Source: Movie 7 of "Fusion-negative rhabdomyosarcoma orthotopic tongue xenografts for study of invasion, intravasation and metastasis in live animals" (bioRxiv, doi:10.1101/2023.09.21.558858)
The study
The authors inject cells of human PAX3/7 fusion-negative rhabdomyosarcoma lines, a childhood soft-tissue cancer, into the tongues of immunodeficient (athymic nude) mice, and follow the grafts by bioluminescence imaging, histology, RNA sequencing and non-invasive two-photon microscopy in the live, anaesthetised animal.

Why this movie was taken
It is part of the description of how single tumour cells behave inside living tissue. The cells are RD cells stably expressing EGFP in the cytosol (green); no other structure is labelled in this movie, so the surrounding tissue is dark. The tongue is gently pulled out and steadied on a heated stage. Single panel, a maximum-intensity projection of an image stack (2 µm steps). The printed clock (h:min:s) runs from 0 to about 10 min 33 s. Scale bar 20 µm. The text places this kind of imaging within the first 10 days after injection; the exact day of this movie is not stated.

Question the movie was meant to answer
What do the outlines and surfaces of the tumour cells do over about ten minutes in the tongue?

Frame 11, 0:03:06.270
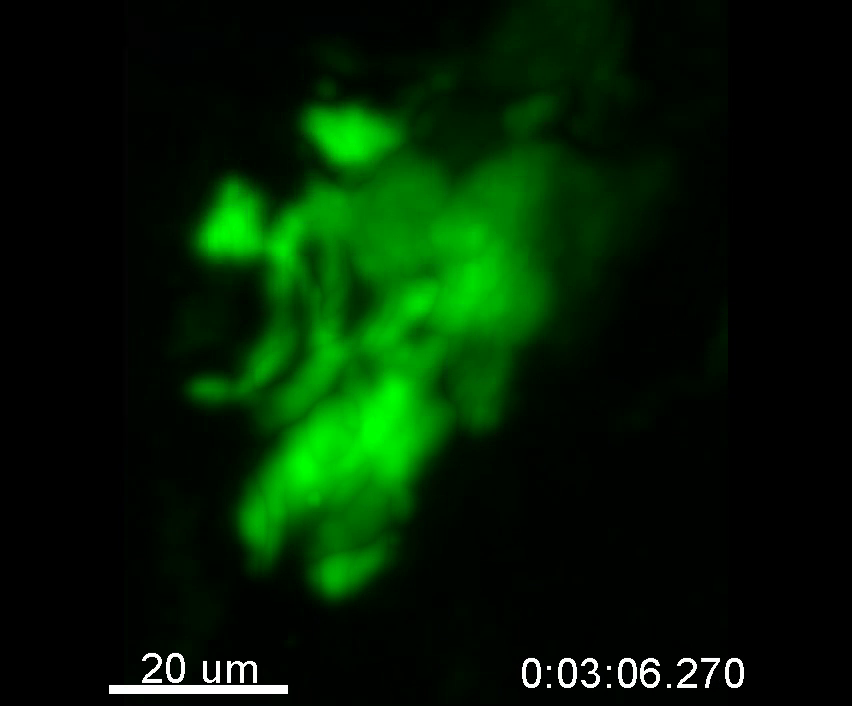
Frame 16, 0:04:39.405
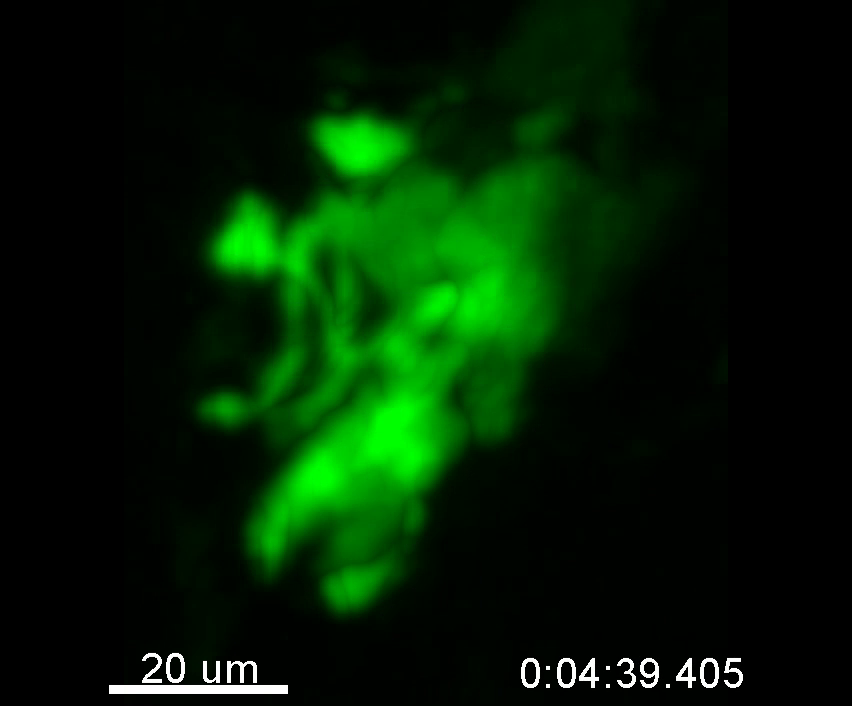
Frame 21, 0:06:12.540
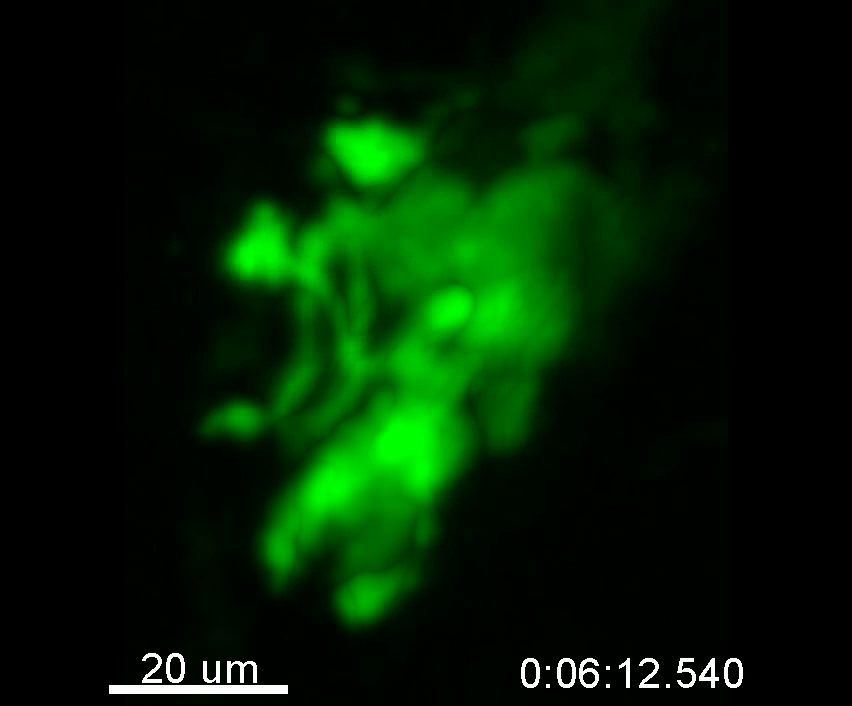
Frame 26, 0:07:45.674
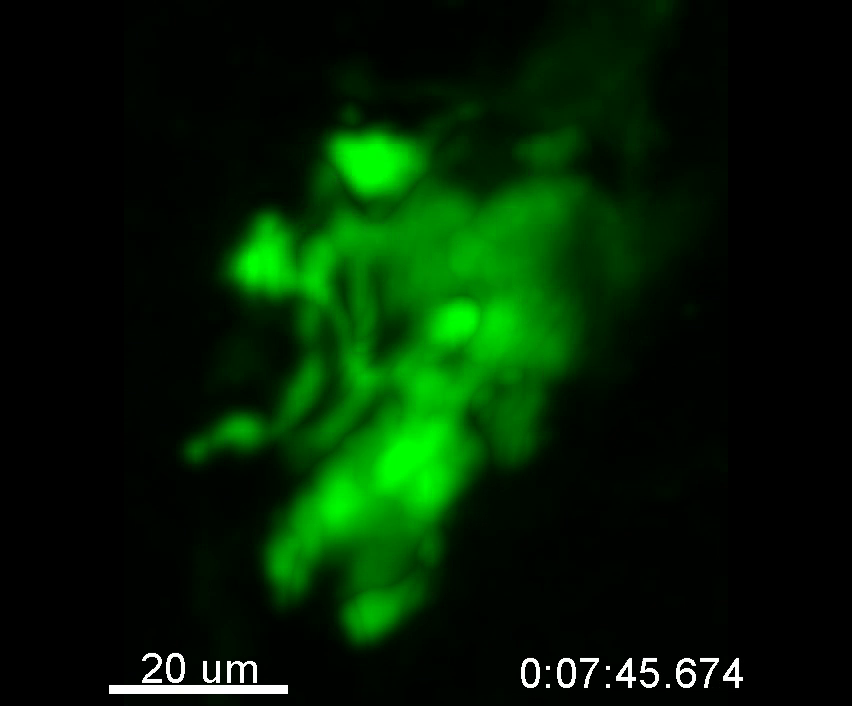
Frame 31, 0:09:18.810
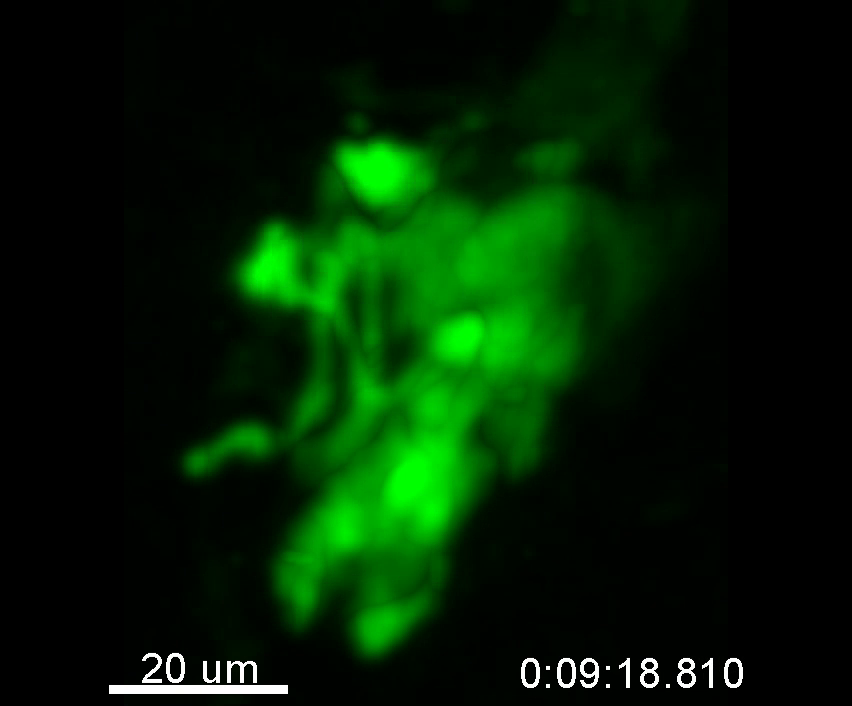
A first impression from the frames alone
Protrusion advances by serial swellings: bulb, constriction, second swelling, lobed head, while the older bulb shrinks. Seen: a faint point becomes a club on a narrow neck (3:06), then a rounder bulb (4:39). A narrow point leaves the bulb (6:12), a second swelling forms across a constriction (7:45), the shape evens into a curved finger (9:18), and the end becomes a broad lobed head while the older bulb shrinks (10:33). The tip gains roughly 10 µm on its neighbours, and the cell body does not follow. Inference: cytosol is handed forward from one compartment to the next, as if a thin probe finds a gap and pressure then fills the space beyond it. The several-minute lifetime and changes of direction do not fit a single classical bleb or a smoothly growing pseudopod. It could be a hybrid mode, an actin probe followed by hydraulic inflation, used to pass through pores in muscle matrix. Mechanism unproven.

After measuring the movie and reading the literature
Tumour cell protrusion lengthens, then swells at tip
In the living mouse tongue, one rhabdomyosarcoma protrusion grew as a bulb on a narrow neck, sent out a thin point and then swelled at that point, but the movie does not show that the older bulb emptied into the new head.

The test that mattered most came out against the first reader's mechanism. If the old bulb had handed its cytosol to the new head, EGFP close to the neck should fall as the head fills. Measured at fixed distance, it does not: within 7.5 um of the neck it is 206 before and 197 after the last step, while beyond 7.5 um it rises from 78 to 144. The apparent 37% shrinkage of the bulb is mostly the constriction moving back toward the neck.

What is seen is still a real sequence of shapes, in one protrusion of one cell. A faint point becomes a club on a neck, then a bulb; a thin point leaves the bulb, and a broad head forms at the end. There are eight independent stacks about 90 s apart. From stack 3 to 8 the neck-to-tip path grows from 5.1 to 12.2 um and EGFP beyond the neck rises about 3.5-fold. In the last step length hardly changes while the head radius goes from 2.05 to 2.86 um. That step rests on one stack with strong drift, so the two-lobed form may be partly motion.

Brightness is not steady everywhere. One control body stays within about 5%, another rises about 30%. The distal growth exceeds this; the 32% dimming of the proximal cell does not clearly, so supply from the cell body is only likely.

Of five movies opened, Movie 4 has a similar case in one cell: a front swelling grows beside a lymphatic vessel as the rear one falls by more than half. The rear one then partly refills, and the controls also dim. Movies 2 and 5 lack it, Movie 6 shows only a bead ahead of a thread, and Movie 3 is too coarse.

The best reading is a protrusion that lengthens and then widens. Whether matrix gaps, actin or pressure shape it is untested, since none was labelled or perturbed here. An uneven ordinary pseudopod explains most of it.

Fig. 7K already prints the sequence with arrows on this protrusion; the text calls such protrusions long, thin and reminiscent of invadopodia. Thin probes that become swelling protrusions are known in transformed macrophages (PMC3782453), and a bleb that passes a pore and grows is known in fibrosarcoma cells (PMC6089916). What remains new is a measured example in live tongue, a new case of a known kind. The original 3D stacks of Movies 4 and 7 would decide the question of transfer.

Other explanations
1. Ordinary actin-driven pseudopod of uneven width: about 50% as driver. For: slow (about 1 um/min), persistent, old bulb retained. Against: round swellings on narrow necks. EGFP alone cannot decide.
2. Rigid protrusion tilting, or axial drift uncovering it: about 15%. For: large drift, a control body brightening about 30%, projection only. Against: new swellings form in order and head size overtakes the bulb.
3. Whole cell starting to squeeze out, or a fragment pinching off: about 20%. For: neck peak 90 to 50, proximal dimming. Against: no nuclear label, movie ends.
4. Single classical bleb: about 5%; the swelling persists for minutes and extends by a point.
5. Motion within the last stack causing the two lobes: about 40% for the cleft only; drift is largest there (about 18 px) and a striped patch is visible. The last widening rests on this single stack, so some of it may be affected too.
6. Photodamage beading: under 10%, not testable.

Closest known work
Nearest: PMC3782453 (opened in passages): parasite-transformed macrophages in matrigel send out filopodia-like extensions that become blebbing protrusions and expand the matrix, with an hourglass neck. Same: thin probe then swelling. Differs: other cell type, in vitro, actin shown.
PMC6089916 (opened in passages): fibrosarcoma cell in collagen pushes a large bleb through a pore; it becomes a stable pseudopodium that grows until the body follows. Same: sarcoma, growing bulb beyond a narrow place. Differs: in vitro; no second swelling in the passages read.
PMC5010735 (opened in passages): blebs and actin-rich protrusions alternate in zebrafish progenitors in vivo; not in series on one protrusion.
PMC6391022 (abstract only): cytoplasm redistributes into blebs in vivo.
Left as new: only that a similar shape sequence is seen in rhabdomyosarcoma in live tongue, with measurements; no new mechanism. Searches for rhabdomyosarcoma found no such description, but they cover only open papers.

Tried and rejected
Hand-over from old bulb to new head in Movie 7: rejected as unsupported after the fixed-distance test; it had rested on a moving border. My earlier claim of steady brightness: narrowed, as a second control rises about 30%. 35 frames as samples: rejected. Scale of 11.5 px/um: rejected. 'The body does not contribute': undecided. Saturation of the protrusion: excluded (peak 167). In Movie 4, hand-placed seeds make the front/rear border approximate, especially in stacks 3-4, and the front head has a few saturated pixels in stacks 7-8. Axial tilt cannot be tested without the 3D stacks.

